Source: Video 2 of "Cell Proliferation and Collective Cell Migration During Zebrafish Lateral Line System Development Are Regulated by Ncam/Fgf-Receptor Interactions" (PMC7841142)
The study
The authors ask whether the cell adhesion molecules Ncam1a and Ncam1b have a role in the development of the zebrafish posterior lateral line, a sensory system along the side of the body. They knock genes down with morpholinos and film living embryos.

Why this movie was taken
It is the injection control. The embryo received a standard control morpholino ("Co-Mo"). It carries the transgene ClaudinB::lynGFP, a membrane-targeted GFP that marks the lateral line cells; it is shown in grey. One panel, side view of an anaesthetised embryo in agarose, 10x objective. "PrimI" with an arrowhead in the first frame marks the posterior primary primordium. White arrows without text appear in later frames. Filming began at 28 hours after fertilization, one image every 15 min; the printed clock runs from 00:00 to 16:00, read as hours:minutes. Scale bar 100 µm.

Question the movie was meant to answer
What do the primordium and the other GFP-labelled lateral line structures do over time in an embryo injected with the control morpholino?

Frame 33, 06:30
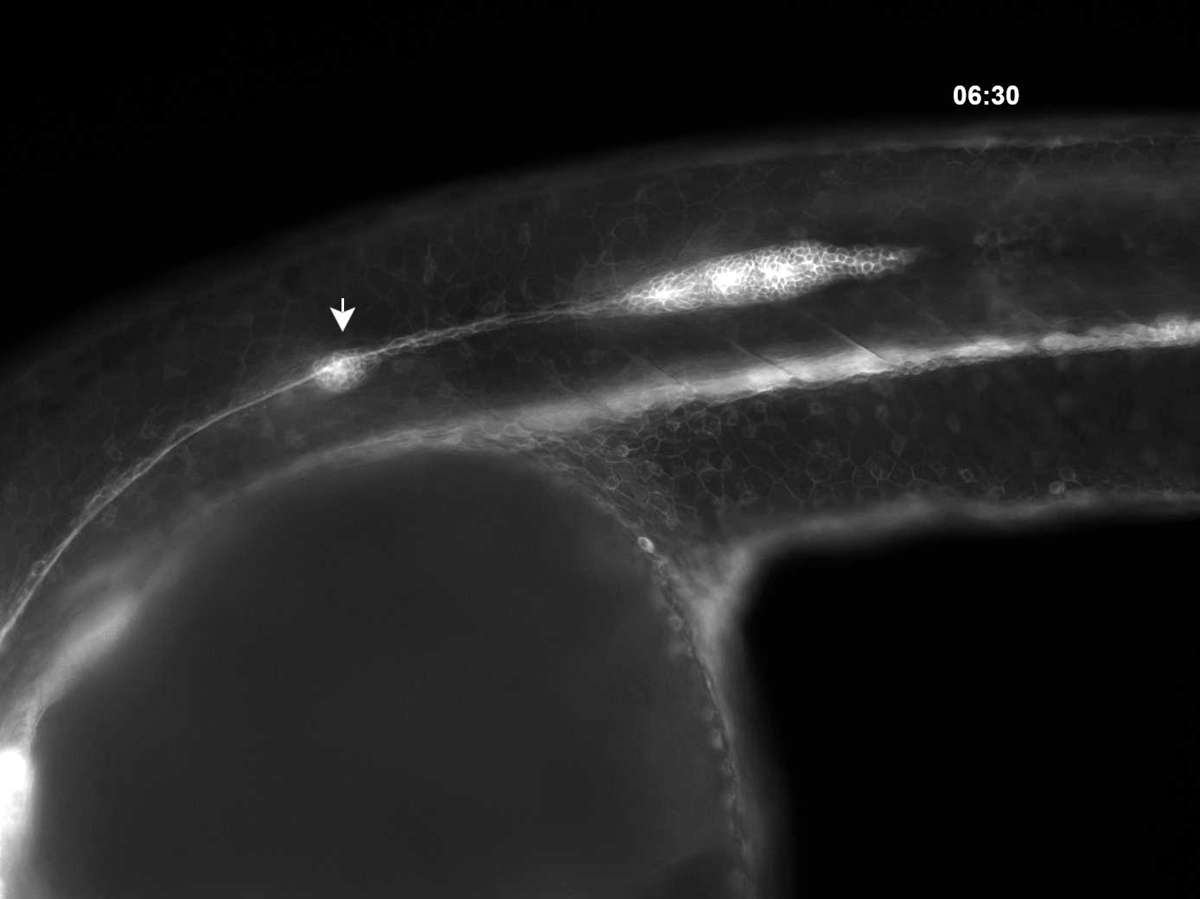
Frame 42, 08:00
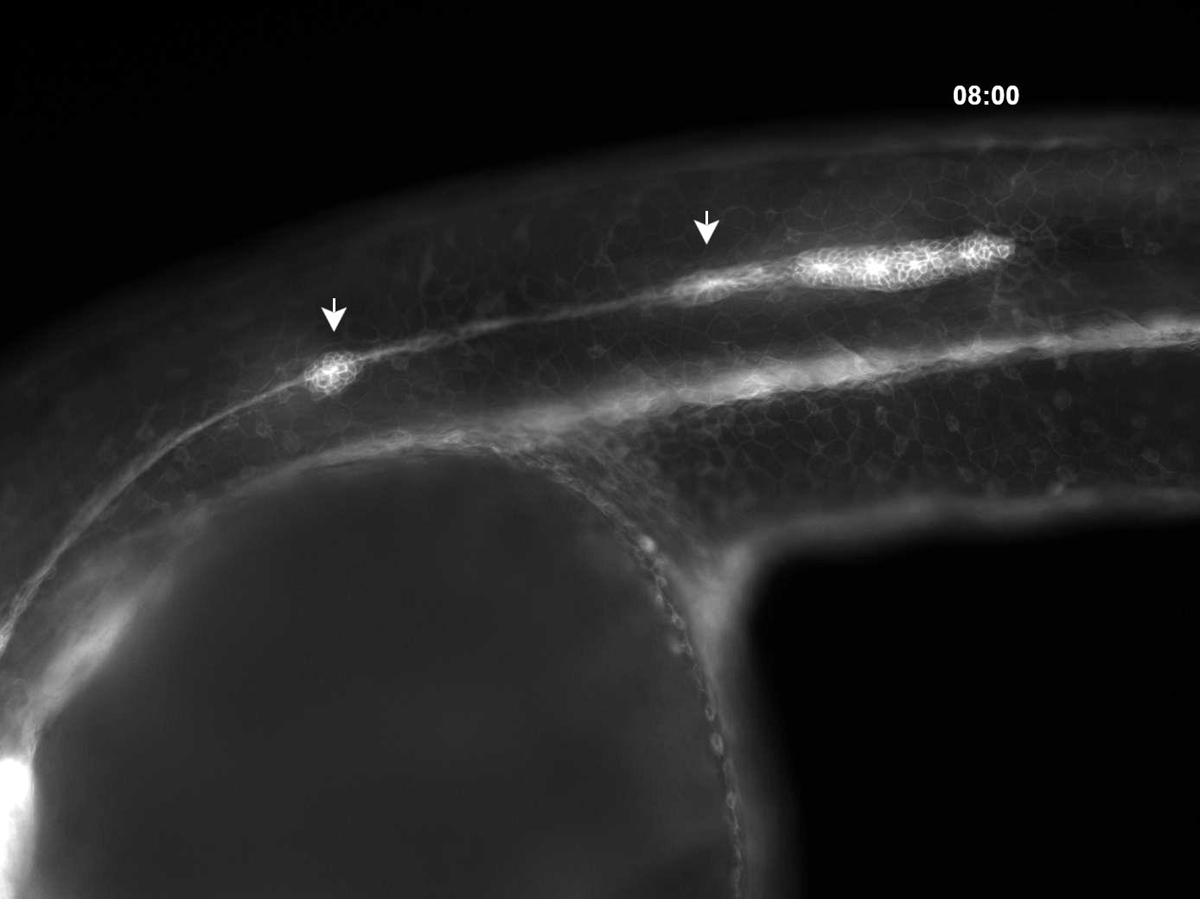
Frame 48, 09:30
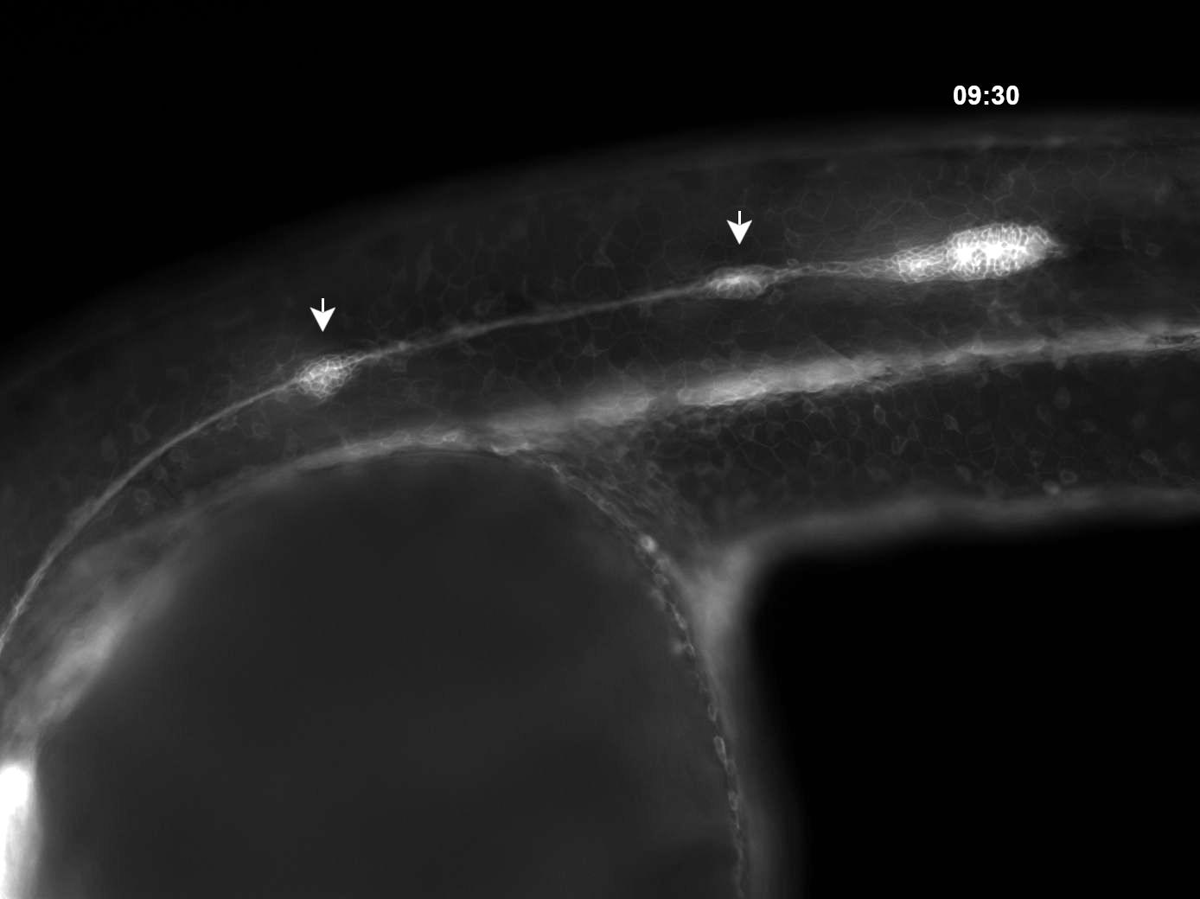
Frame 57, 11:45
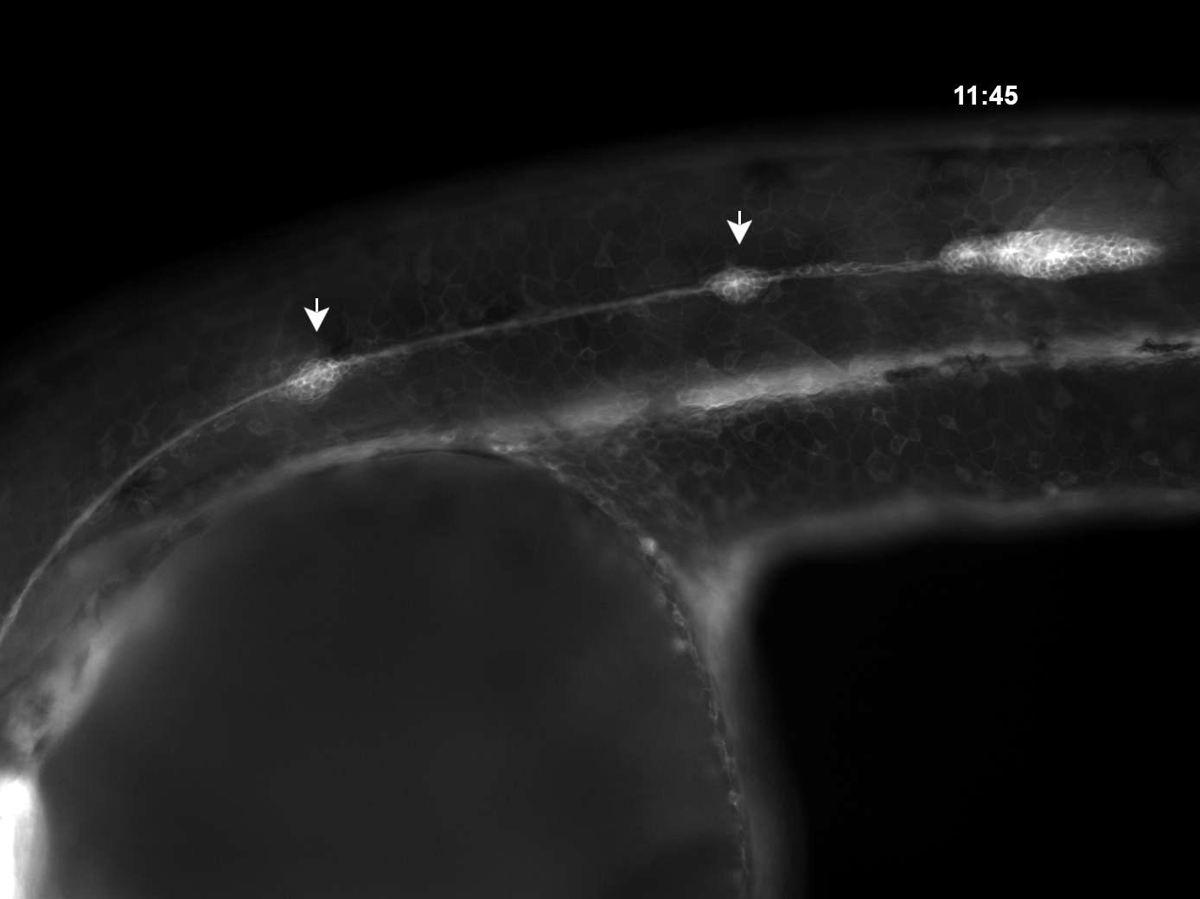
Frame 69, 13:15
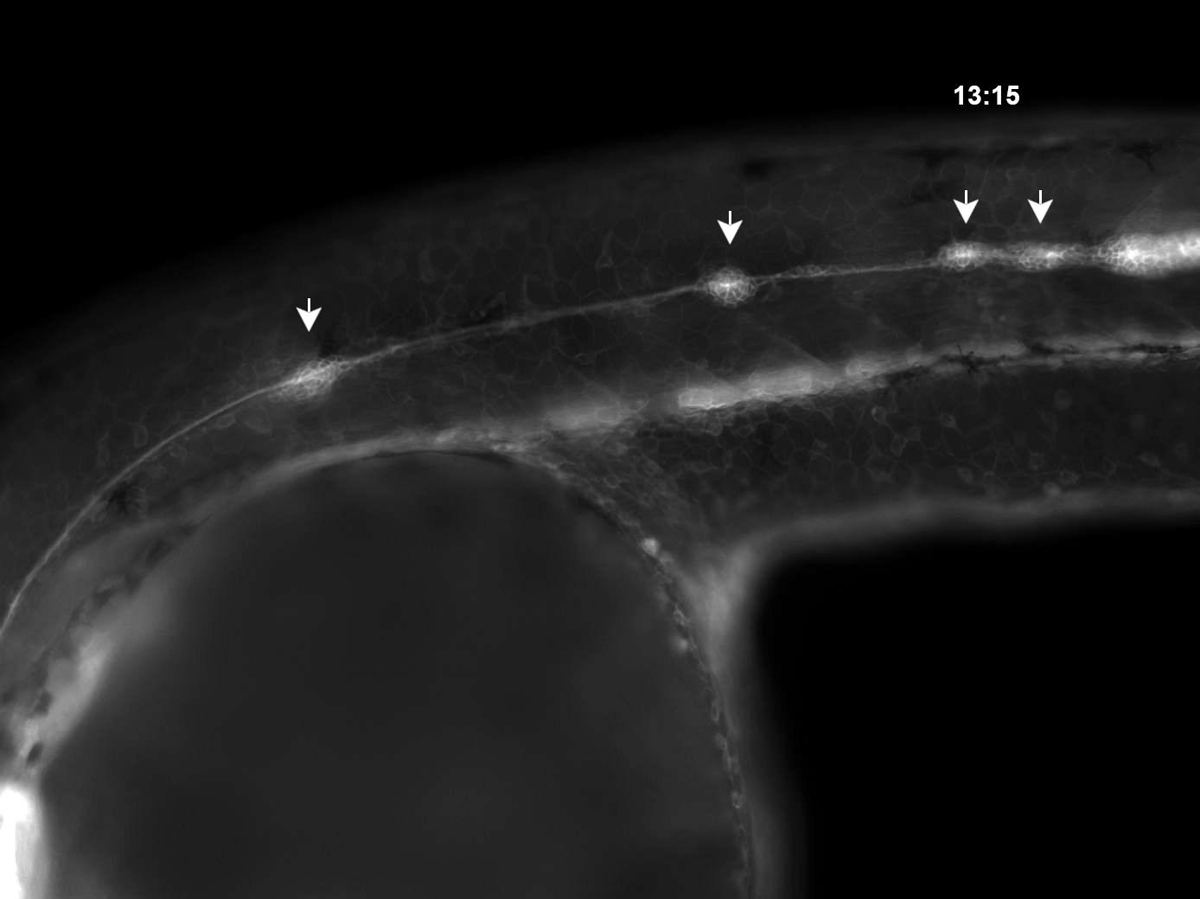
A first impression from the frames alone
The front nearly stalls while followers keep moving, so PrimI compresses and then re-extends. Seen: after about 08:15 the tip gains only about 10 µm in an hour while the rearmost retained rosette keeps moving at about its usual pace. The group turns into a compact oval by about 10:00-10:30, then a thin pointed front re-emerges. Followers that are only towed should stop when the tip stops. Known from other work: followers have traction of their own, and slowing the leaders by altering Cxcl12a gives a similar compression. Inference: this control embryo shows a spontaneous, reversible version, with front and rear motility uncoupled for about an hour. The background mentions no such pause, and my earlier notes record none in the wild-type sibling.

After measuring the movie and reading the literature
Migrating cell group's front pauses, rear catches up
In the single control zebrafish embryo filmed, the front of a migrating group of sensory-organ precursor cells almost stopped once, for about an hour, while cells further back kept moving, so the group bunched into an oval and then stretched out again.

No cause could be tested here: one movie, one stall, and no record of forces, protrusions or chemokine.

The lateral line primordium normally advances with a tapered front and drops clusters from its rear. In the one control-morpholino embryo filmed, its front nearly halted once. Between 8:30 and 9:30 the tip advanced about 11 µm, after two hours at about 64 µm/h. In the same hour tracked texture moved 11 µm at the front, 23 in the middle and 37 at the rear rosette. The body shortened from about 163 to 114 µm, the part behind the tip widened from 26 to 33 µm, and a pointed front then grew out. The kymograph shows the same step.

Imaging does not explain it. Drift was about 2 px, the only focus jump came an hour earlier, and the front widened rather than faded.

Two corrections. The front had first run ahead of the rear, so this is a sprint followed by a stall. And the rear did not stay at its usual pace throughout: it decelerated, made about 26 µm in the next hour and about 5 in the one after, as it became the next deposit. Part of the final lengthening is that nearly still cluster.

The interpretation is therefore only partly supported. Followers outran a stopped front for about an hour, which fits traction of their own, but recoil of stretched tissue is not excluded and 'uncoupled' is too strong. 'Spontaneous' is not established: a patch of small, bright-bordered skin cells lay across the path hours before arrival, and the tip stalled at its far edge. Skin is needed for migration (PMC7688310). But the front crossed most of the patch at full speed, and my attempts to measure it failed.

No comparable stall appears in 31 one-hour windows of the uninjected movie or 40 of the ncam1a morphant, which shows a milder blunting. The double-morphant movie prints 'compression of PrimI', and a legend calls sibling primordia constant in size. One control compressing briefly is a caution about single compact frames; it does not touch the lasting morphant defect.

The behaviour is of a known kind. PMC13405218 shows leader slowing compressing the primordium, and mentions rosette fusion and splitting in controls with periodic slowing and speeding. What is left is the trigger: image skin and primordium in separate colours in many embryos and ask whether stalls fall at such patches more often than chance.

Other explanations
1. Local skin irregularity holding the leaders (about 0.3 as trigger, compatible with the main explanation). For: a patch of small, bright-bordered skin cells lies over the path at x about 985-1060, is visible hours before arrival, and the tip stalls at its far edge; PMC7688310 shows migration needs the skin. Against: 1 patch and 1 stall; automatic cell-size measurement failed and gave no consistent size difference; skin tracking showed no convincing convergence; the front crossed most of the patch at full speed; I did not survey other patches without a stall.
2. Elastic rebound after overshoot (about 0.3 as contributor). For: the front outran the rear for 2 h before. Against: the tip was not seen to retreat (0 backward steps over 2 px at three thresholds, 2 at the highest).
3. Patchy Cxcl12a by chance (about 0.25). For: partial cxcl12a knockdown gives intermittent stalls in PMC13405218. Against: no readout; an unrelated morpholino was used here.
4. Focus, drift or display artefact (about 0.05). For: the thin tip reappears while skin sharpness slowly declines. Against: no focus step at onset or end, bulk stalls, front widens.
5. Ordinary change linked to deposition (about 0.2). For: one deposit detached at 8:00-9:00, and the rear rosette's later slowing is itself deposition. Against: the first deposit here and the deposits in Video 1 came with no such stall.

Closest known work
Nearest: PMC13405218 (Development 2026, opened by keyword). Same: leaders slow, trailing cells continue, primordium compresses and rounds, re-extends; control embryos sometimes show rosette fusion and splitting with periodic slowing and speeding. Differs: mainly Cxcl12a manipulation and resolved rosettes. Left as new: only one measured example in a control-morpholino embryo, and its coincidence with a skin patch.
PMC7688310 (eLife 2020, opened by keyword). Same: reversible stop and changed leader shape tied to the overlying skin. Differs: skin mechanically removed, and the whole primordium stops.
PMC12190344 (preprint, abstract only): same result by its abstract. PMC5393887 (model, abstract only). Dalle Nogare 2014 is cited inside PMC13405218 but was not found by search and not read.

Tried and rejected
Automatic skin-cell segmentation: over-split, one window contaminated by arrow text, areas not used. Skin block-matching: weak near the glowing primordium, no clear convergence. Clock crop missed the clock. First Video 1 kymograph followed the wrong line; replaced. Per-frame thresholded rear edges jump at deposition, so texture tracking was added; it lowered the rear figure from 43 to 37 µm and showed the rear slowing, which weakened my first wording. Rosette counting for fusion not attempted: the 10x body is saturated. A survey of skin patches without stalls was not done.

